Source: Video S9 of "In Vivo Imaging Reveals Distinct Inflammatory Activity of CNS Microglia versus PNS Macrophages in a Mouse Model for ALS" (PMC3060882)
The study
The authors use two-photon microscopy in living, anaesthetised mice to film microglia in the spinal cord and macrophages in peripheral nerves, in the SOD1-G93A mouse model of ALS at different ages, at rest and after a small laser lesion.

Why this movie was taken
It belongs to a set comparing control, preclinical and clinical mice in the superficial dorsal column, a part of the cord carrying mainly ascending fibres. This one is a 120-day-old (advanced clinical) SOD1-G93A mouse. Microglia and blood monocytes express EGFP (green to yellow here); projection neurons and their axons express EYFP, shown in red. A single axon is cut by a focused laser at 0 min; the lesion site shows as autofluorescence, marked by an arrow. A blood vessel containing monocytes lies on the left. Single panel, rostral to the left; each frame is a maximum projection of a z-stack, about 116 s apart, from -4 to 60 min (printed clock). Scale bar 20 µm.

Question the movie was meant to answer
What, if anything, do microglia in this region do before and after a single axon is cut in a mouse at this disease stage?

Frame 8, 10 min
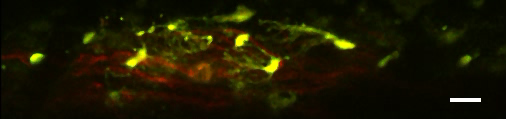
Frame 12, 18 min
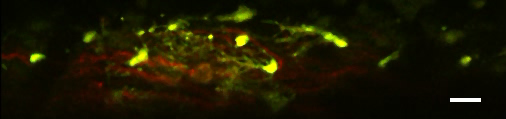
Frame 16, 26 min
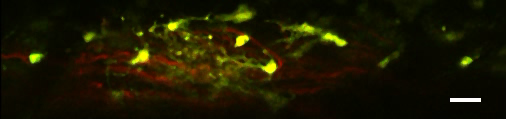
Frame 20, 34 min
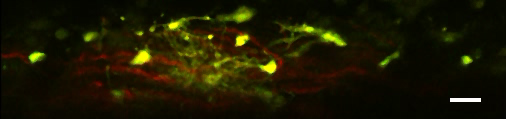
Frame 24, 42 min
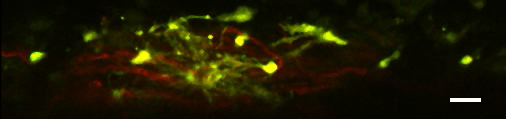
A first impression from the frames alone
A bright EGFP bead stays at the tip of a withdrawn microglial arm for about 45 minutes. Frames: before the cut a thick arm of the rostral group ends in a bright expanded tip. The arm thins and becomes beaded at 8 to 12 min. By 14 min the end is a compact round bead. It holds its place and brightness to 60 min while the arm behind it fades to a thin strand or cannot be followed, and it becomes oblong or double from about 48 min. Smaller beads also lie along other thinned arms of this group. Established: EGFP is a freely diffusing cytosolic protein, so a bright bead needs a sizeable volume, either connected by a thin neck or sealed off. Inference: the tip may be anchored to an axon, node or vessel while the cell drains membrane toward the injury, or it may be a fragment pinched off during rapid redistribution. Shedding of processes by chronically activated microglia would be a notable disease feature.

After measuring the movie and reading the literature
A microglial arm tip stays behind after injury
When a microglial cell sends its processes toward a nearby cut axon, the swollen tip of one old arm stays put as a bright bead for the rest of the hour; a dim strand still seems to reach it, and a lasting bright spot on a process was also seen in one preclinical and one healthy mouse, so the movie gives no good evidence that diseased microglia shed pieces.

What cannot be tested comes first: whether the bead shares cytosol with its cell, and what holds it in place, would need the z-stack, bleaching or markers. The count is one bead on one arm.

A microglial cell rostral to the lesion has an arm ending, four minutes before the cut, in a bright hooked swelling. After the cut the cell sends fine processes toward the injury. Over 8-14 min the swelling loses its skirt and becomes a spot about 3 µm across, which keeps its place within about 1 µm to 60 min. So the bead is real, but it is an old tip rather than a new structure. Its peak is clipped from 14 min on, and its summed signal is lower than before the cut, so constant brightness is not shown.

The arm thins but is not seen to leave. A ridge at its height stands above both sides in 32 of 33 frames, while the far side of the bead shows almost nothing from 14 min on. This favours a connected tip. Three results limit that: the ridge is weakest close to the bead late in the movie, it is covered by a broad process in the last frame, and it is no stronger than other processes in the web, so an overlapping process could imitate it. Oblong shape comes and goes from 30 min, and doubling is not resolved.

Two of four other movies contain a related case. In the preclinical movie S8 a node on an arm brightens after the cut and lasts the hour, though it fades late and its upstream side shows no ridge in most bins. In the control S7 a process node present before the cut persists to the end on a measurable strand, though that strand leads into the lesion web. One case in each mouse cannot give rates by stage, but it removes the reason to call this a disease feature.

The simplest account is that the cell drains one arm while its already swollen, stationary tip keeps what is left. Pinching off remains possible, because a neck can be finer than the 1.5-2.4 µm z step. An inclusion in the tip cannot be excluded by colour.

The source paper does not mention the bead in the passages read; Fig. 3A shows it unlabelled. The nearest opened paper, PMC8410814, reports hour-long stable microglial contacts at nodes of Ranvier in mouse dorsal cord. What remains new is one tip that outlasts the redirection of its arm: a minor case of known microglial polarization.

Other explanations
1. Sealed or pinched-off fragment (about 15%). For: the bead stays bright while its arm thins; the strand is weak (13-16) at x 202-205 late; in S8 the upstream side shows no ridge in five of seven bins (for example 12 vs 10, 11 vs 12, 5 vs 6), although the downstream side does in all seven. Against: a strand is measurable in S9 in 32 of 33 frames. Not decidable without bleaching.
2. Autofluorescent or lysosomal inclusion in the tip (about 10%). For: fixed and bright; red/green 0.93-0.96, above the inner bead's 0.80-0.87. Against: the compact cell (0.94-0.97) and caudal soma (0.89-0.94) have the same colour, so colour does not decide.
3. Separate small cell (about 5%). For: round, bright. Against: it is the end of a continuous arm from -4 to 6 min and about 3 µm is small for a soma.
4. Display artefact as the whole explanation (under 1%): clipping exaggerates steadiness, but does not fix the position; the neighbouring compact cell's centre drifts about 2 px over the movie.

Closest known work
PMC8410814 (opened passages), the nearest: microglial contacts with nodes of Ranvier in mouse dorsal spinal cord are held through most of 1-h and 3-h two-photon movies, and thick processes there are mostly non-moving. Same: lasting fixed microglial contact in this tissue. Differs: no laser cut with the cell draining away from its fixed tip. What is left as new is only that one such tip outlasts the redirection of its arm; no node is marked here.
PMC1808448 (opened passages): SOD1-G93A rats, end-stage fragmentation of microglial cytoplasm. Same: mutation. Differs: fixed grey matter, whole-cell breakdown.
PMC3428282 (opened passages): same laboratory and lesion in SOD1-G93A cord; passages returned do not mention beads.
PMC13572864 (not opened; abstract): microglial migrasomes in retina. Migrasomes are vesicles on retraction fibres; here the bead is a pre-existing process tip.
PMC3060882 (source): polarization.

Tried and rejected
Not possible here: bleaching, z-stack inspection, node or vessel markers.
Colour test: does not separate bead from somata. Brightness test: clipped. Strand test: positive against the far side of the bead, but not stronger than other web processes. Upstream ridge of the S8 node: absent in most bins, against my reading. Automatic counts of compact persistent spots (S9 11, S7 10, S8 16, S2 4) mix puncta, nodes and background, miss the S8 node and cover unequal fields, so they are not compared between stages. S2 rejected for focus jumps, S1 for coarse scale. Ten literature searches returned no paper on a bead at a drained microglial tip; titles and abstracts only.
Corrected from my first draft: the peak was not 246-255 in all frames, and the strand is not visible to the last frame.

